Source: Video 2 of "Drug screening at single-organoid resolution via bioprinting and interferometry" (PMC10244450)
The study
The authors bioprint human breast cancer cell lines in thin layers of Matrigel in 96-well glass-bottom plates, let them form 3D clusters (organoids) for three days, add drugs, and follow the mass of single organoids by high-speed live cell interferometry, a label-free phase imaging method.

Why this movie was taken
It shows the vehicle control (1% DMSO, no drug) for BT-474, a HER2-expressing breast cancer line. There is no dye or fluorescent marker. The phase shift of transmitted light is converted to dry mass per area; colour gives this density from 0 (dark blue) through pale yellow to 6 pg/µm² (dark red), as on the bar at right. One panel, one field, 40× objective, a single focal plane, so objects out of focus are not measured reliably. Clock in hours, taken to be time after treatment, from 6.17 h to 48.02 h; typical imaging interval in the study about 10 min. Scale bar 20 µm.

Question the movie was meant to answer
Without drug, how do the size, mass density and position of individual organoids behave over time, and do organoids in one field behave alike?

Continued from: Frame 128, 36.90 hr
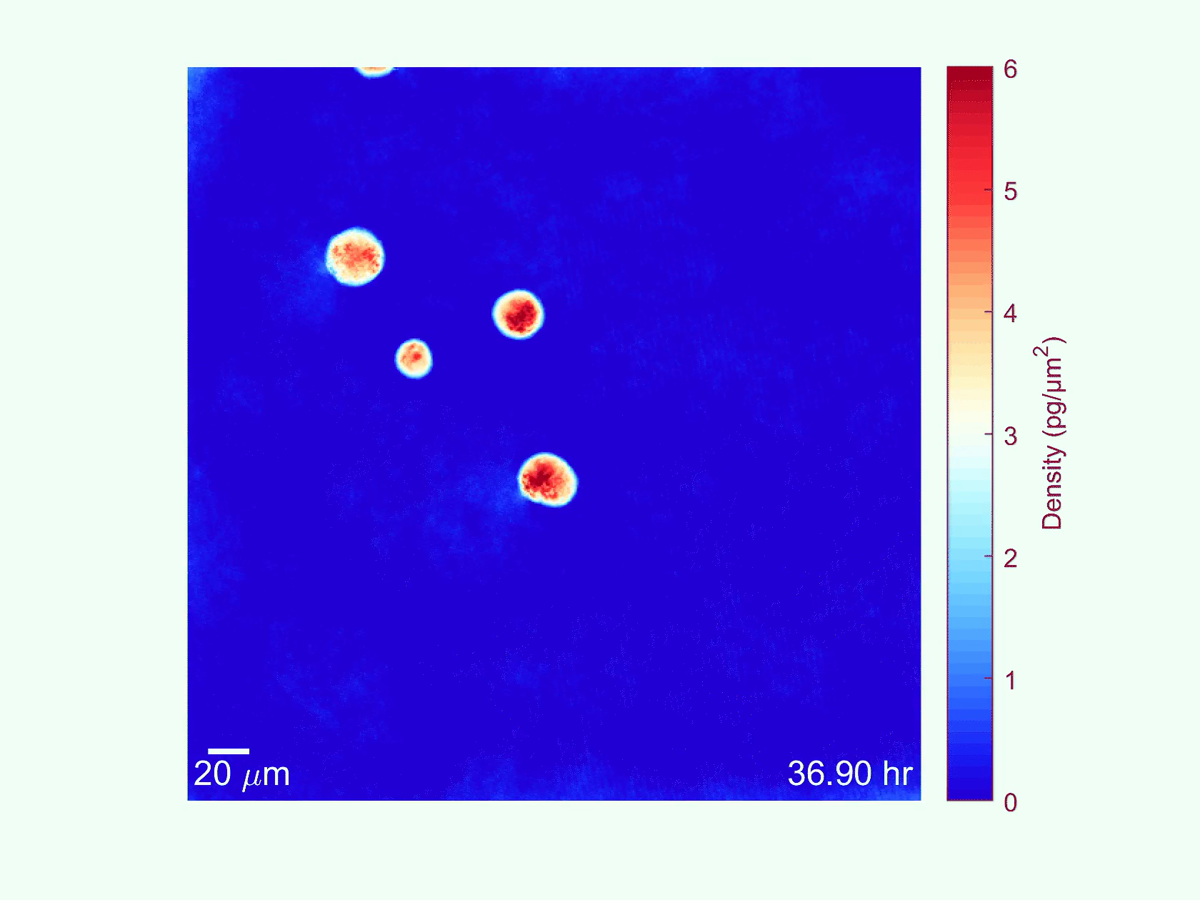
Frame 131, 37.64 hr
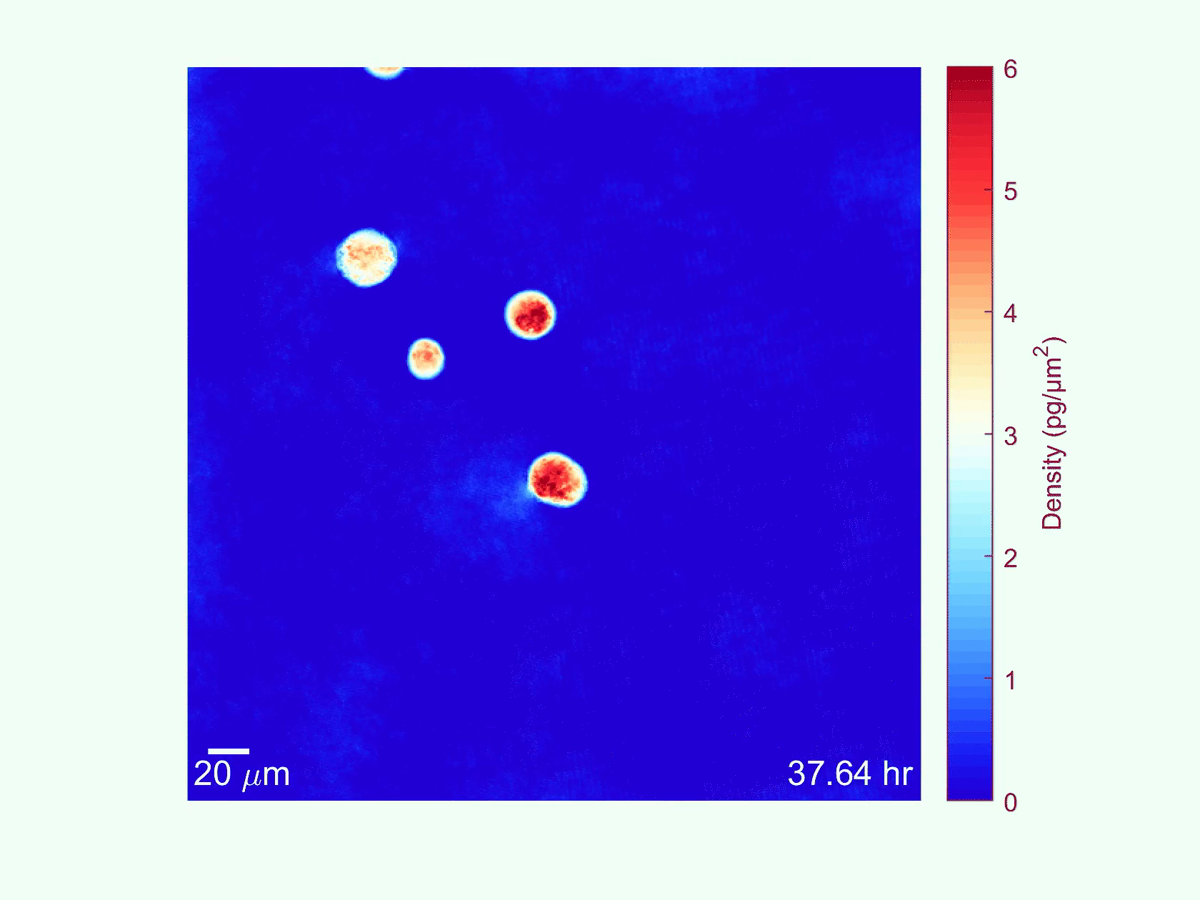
The doublet has stopped turning. Its long axis ends at nearly the same oblique angle as at 36.90 h, after only small wobbles, and its length stays near 28 µm. The shallow notch stays on the same flank, sharpening at 37.40 h before softening again. So the roughly 150° turn was a bout that slowed and then paused, perhaps because the cells' traction on laminin lost its shared direction or the gel resisted; neither is visible here. Mass above 5 pg/µm² spreads from one lobe across most of the body, which fits the two cells sliding into greater overlap along the light path while still adherent.

The paired organoid flickers again, down to about 3.5 pg/µm² by 37.64 h with no shrinkage, so this single dip is not evidence of mass loss. The smallest organoid loses its densest spot and becomes slightly oval, within its usual fluctuation. The densest sphere is unchanged, and the organoids move together, so none is clearly migrating.

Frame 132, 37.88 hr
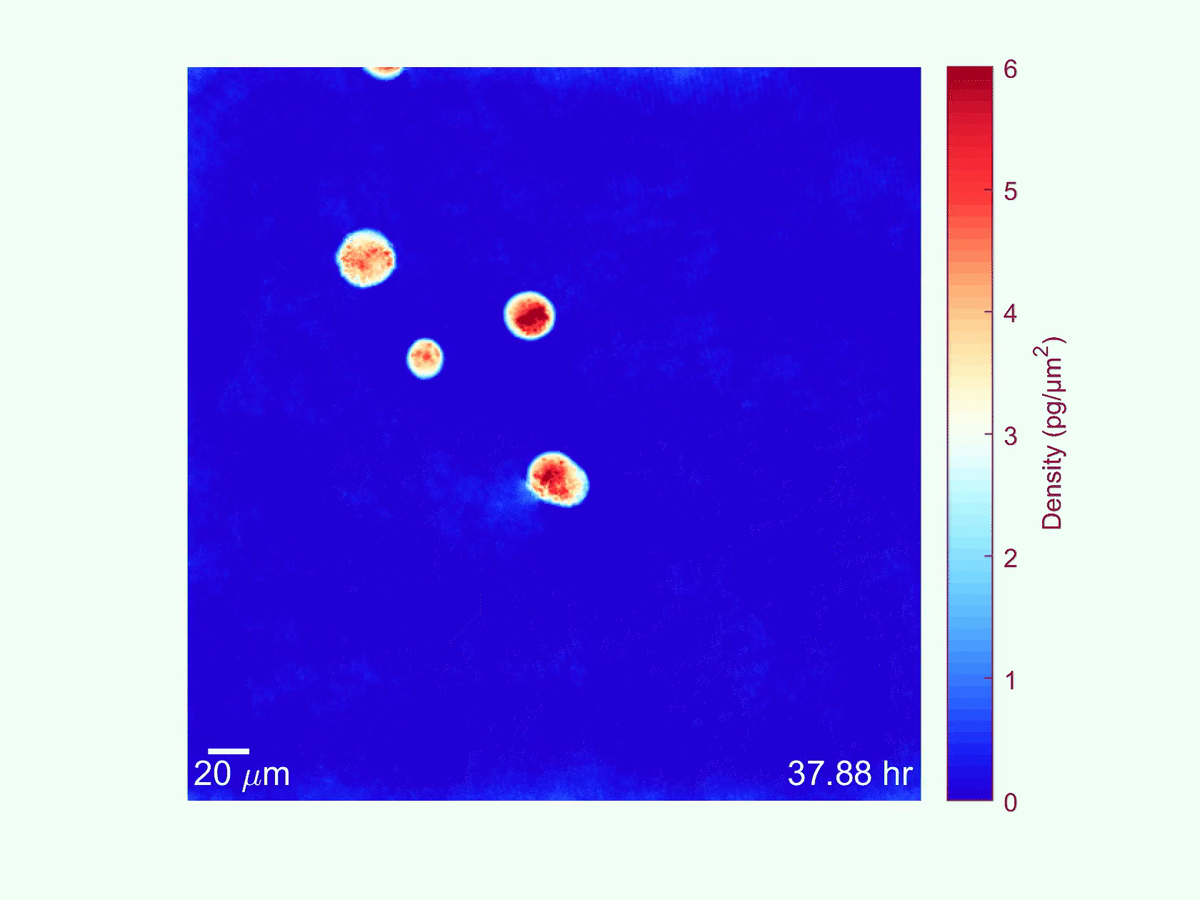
The doublet's two lobes are probably easing apart slightly again while staying adherent. Within 15 minutes, mass above 5 pg/µm² draws back into one lobe, the other pales to about 3–4, and the flank between them flattens into a faint shoulder. The long axis keeps its oblique angle and lengthens by only about 1 µm, so the rotation remains paused. Cells shifting along their shared contact under fluctuating cortical tension would fit, as would a slight tilt or refocusing. So the greater overlap I inferred last time was at most brief, and this single step may be no more than flicker.

The paired organoid returns from about 3.5 to 4–4.5 pg/µm² at unchanged diameter, confirming that its dip was not lost mass; resynthesis could not act so fast. The densest sphere's core deepens towards 6 without enlarging, too quickly to count as growth. The smallest keeps its size, and spacing between organoids holds, so none is migrating or dividing.

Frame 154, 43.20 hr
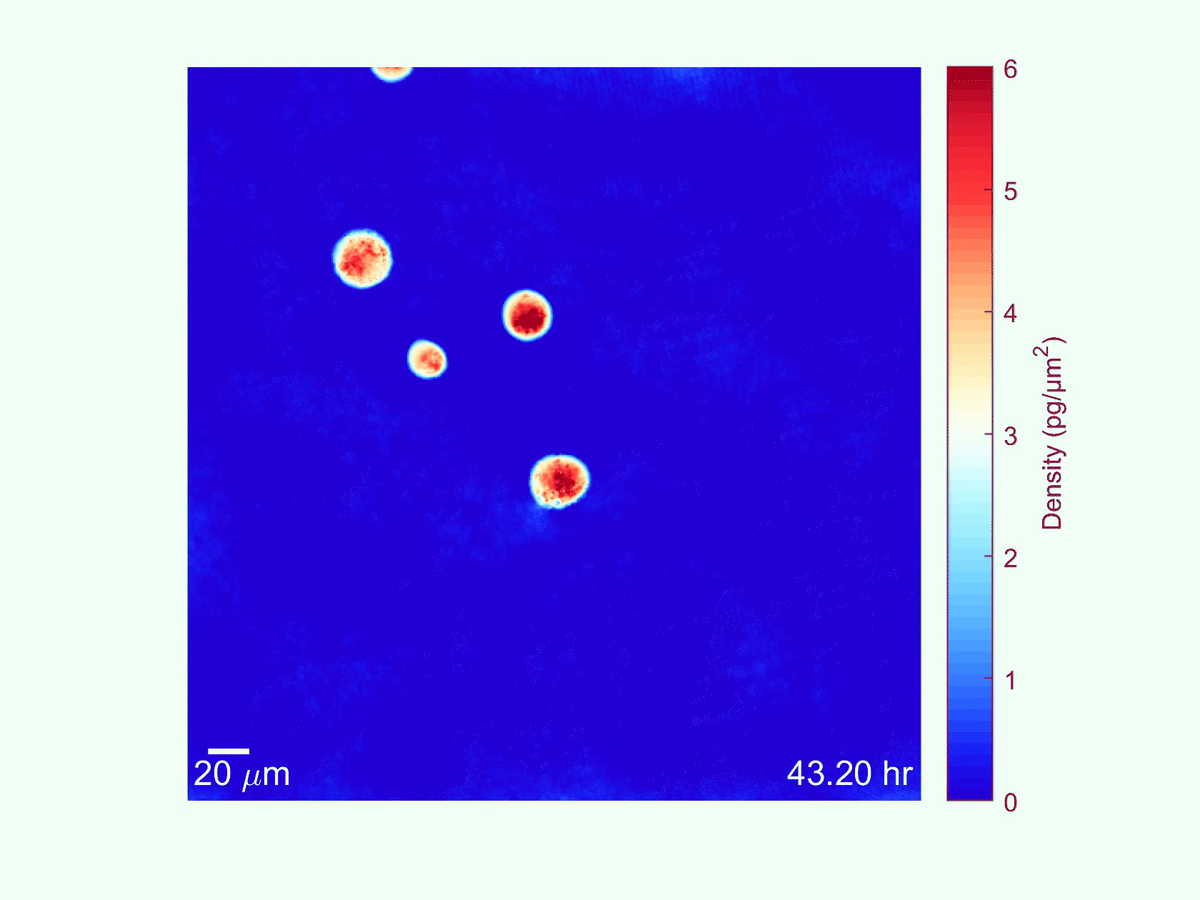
The smallest organoid is rotating. Its off-centre dense cap, with a compact dense spot that may be a nucleolus, moves around the cell in one direction by roughly 110° in 5.3 hours, about 20° per hour, while the densest sphere shows no comparable turn. A pattern kept through the turn favours the cell, or at least its nucleus and cytoplasm, revolving rather than mass reshuffling. Its outline lengthens along changing axes but stays smooth, so cortical flow or integrin traction on laminin could drive it; neither is imaged.

The doublet resumes turning far more slowly, in the same direction as its fast bout. Its long axis reaches nearly crosswise by 40.54 h; by 41.50 h a notch reappears with mass concentrated in one lobe; this evens out by 42.22 h, and at 43.20 h it is rounder, with one central dense region. Cells shifting along an E-cadherin contact would fit, although an end-on tilt could also look rounder.

The paired organoid stays round near 28.5 µm, extending its stable compaction to nearly 13 hours. All four gain mass slowly, by some 4–7%, which changes diameters by only 1–2%. The densest sphere's core sits near the scale's 6 pg/µm² limit, so its gain is understated. No organoid visibly divides.

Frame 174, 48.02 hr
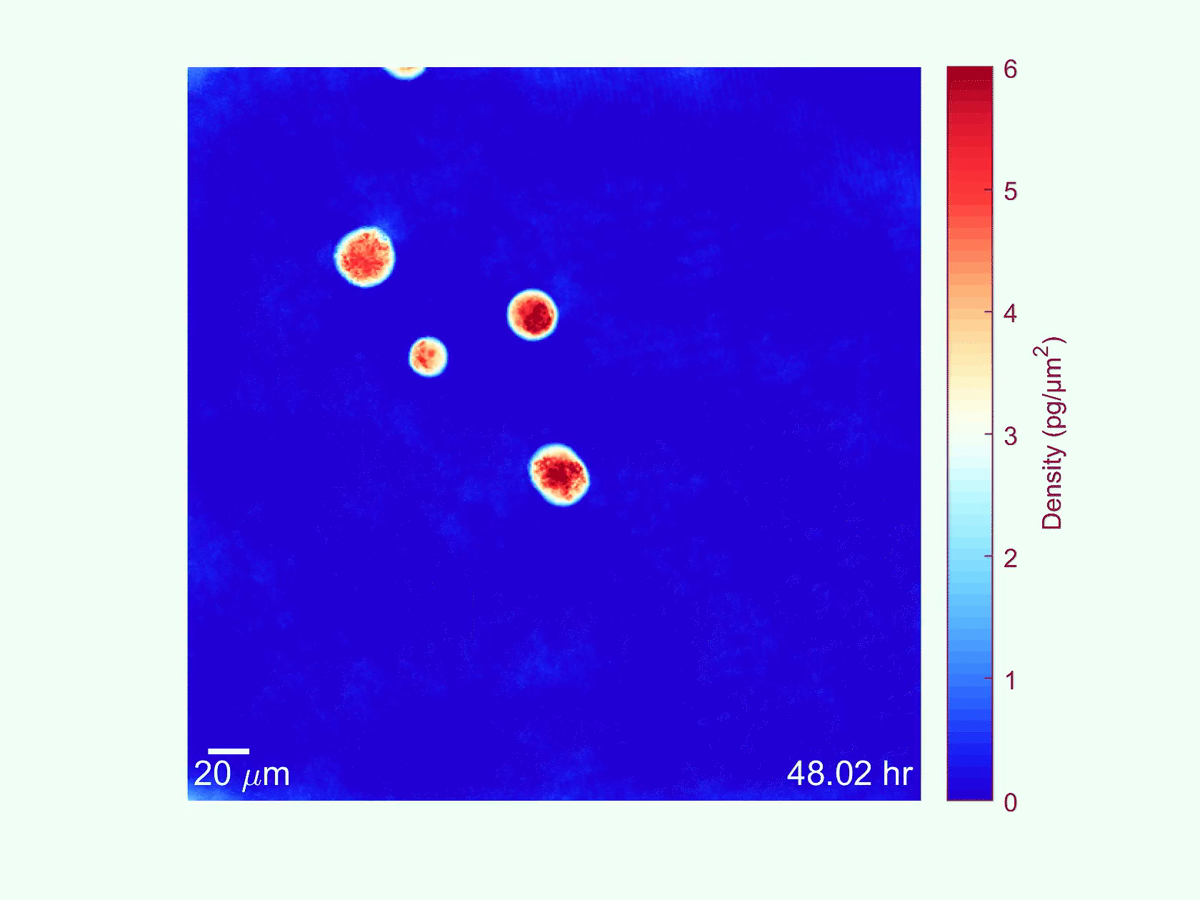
The smallest organoid and the doublet both keep turning. The smallest carries its dense cap on in the same direction, from one flank across to the opposite one by about 47 h, so it has made most of a full revolution since about 34 h. Bumps return briefly around 46 h. The doublet's long axis swings from nearly crosswise, through an oblique tilt by 44.88 h and upright by about 47.3 h, to oblique on the far side, roughly 120° in 4.8 hours and slower than its fast bout; its nearly round phases make the angle approximate. A notch and paling at 44.88 h fade by 45.60 h, so its cells probably slide along their contact without separating. It ends about 3 µm closer to the densest sphere.

The paired organoid flickers between about 4 and 4.6 pg/µm² in its core after 46.8 h, too fast for synthesis. Over 42 hours, however, growth is clear: it goes from about 25 to 29 µm, the densest sphere from 20.6 to 25 µm, and the doublet enlarges too, each gaining roughly 50–60% in mass. The smallest ends near 19 µm with under 10% net gain, because it lost mass early and grew only later. Without drug, then, neighbours differ in growth, density and motion, and none visibly collapses.

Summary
BT-474 cells, driven by amplified HER2, turn nutrients into dry mass, while E-cadherin contacts, actomyosin tension and laminin adhesion probably set cluster shape. BT-474 spheroids do express strong membrane E-cadherin (PMC13116449), but none of these molecules is imaged here. Without drug, three of the four complete organoids grow steadily at about 1.1% of their mass per hour, a doubling time of about 60–65 h. The densest sphere widens from about 20.6 to 25 µm, the widest organoid from 25 to 29 µm, and the doublet enlarges too. The smallest first loses about 10% while its surface blebs (roughly 8–27 h), then grows at nearly 1% per hour once smooth.

Faster motions overlie this growth. The widest organoid migrates from about 8 to 20 h, splits in two between 25.06 and 25.30 h, and rounds into one body by 30.40 h. The doublet looks round near 21.9–23 h, probably end-on, turns slowly one way, then reverses and turns about 150° between 34.7 and 36.9 h, continuing more slowly to the end. The smallest makes most of a full revolution after about 34 h. None spreads, fragments or visibly dies.

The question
Largely answered for this field. Read from the colour scale, projected mass rises by roughly 50–60% in the widest organoid, the densest sphere and the doublet, but under 10% in the smallest. Density flickers within minutes, as at 37.64–37.88 h, which biosynthesis cannot explain. Position is mostly stable apart from shared drift, except that the widest organoid moves about 19 µm relative to the densest sphere, at 1.5–2.8 µm per hour, then stops. Growth is therefore similar in three organoids, while motion and shape differ in all. Four complete organoids in one focal plane, phase errors at edges, and saturation near 6 pg/µm², which understates the densest sphere, limit general conclusions.

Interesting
The widest organoid goes from an unfurrowed sphere of about 2,100 pg to two equal lobes of about 1,000 pg within 15 minutes, close to the mass of the smallest organoid. So I am fairly confident it was one large cell dividing, and several of these organoids are probably one or two cells. Its mass then stays level or dips until about 32 h, though other mammalian cells resume growth in late cytokinesis (PMC6534395); defocus could contribute. The later re-rounding may be compaction or furrow regression. Live histone and membrane markers in 3D would decide.

During its migration the widest organoid's denser side lies within roughly 60° of its direction of travel and turns as its course bends. This suggests front–rear polarity, perhaps a forward nucleus, and migration ends hours before division. Tracking more cells with a nuclear marker would test both links.

The doublet and the smallest organoid turn in place, in opposite senses, beside a sphere that does not turn. This resembles rotation reported in mammary acini (PMC4686989), but I am unsure whether it is active. Beads in the gel would separate cell turning from gel movement; blocking myosin II, β1-integrin or E-cadherin would test the mechanism.

The smallest organoid's switch from blebbing with slight mass loss to smooth growth could be recovery from stress or a cell-cycle change. The switch is fairly clear; the cause is a guess. A CDK2 activity reporter with a caspase dye would distinguish these.

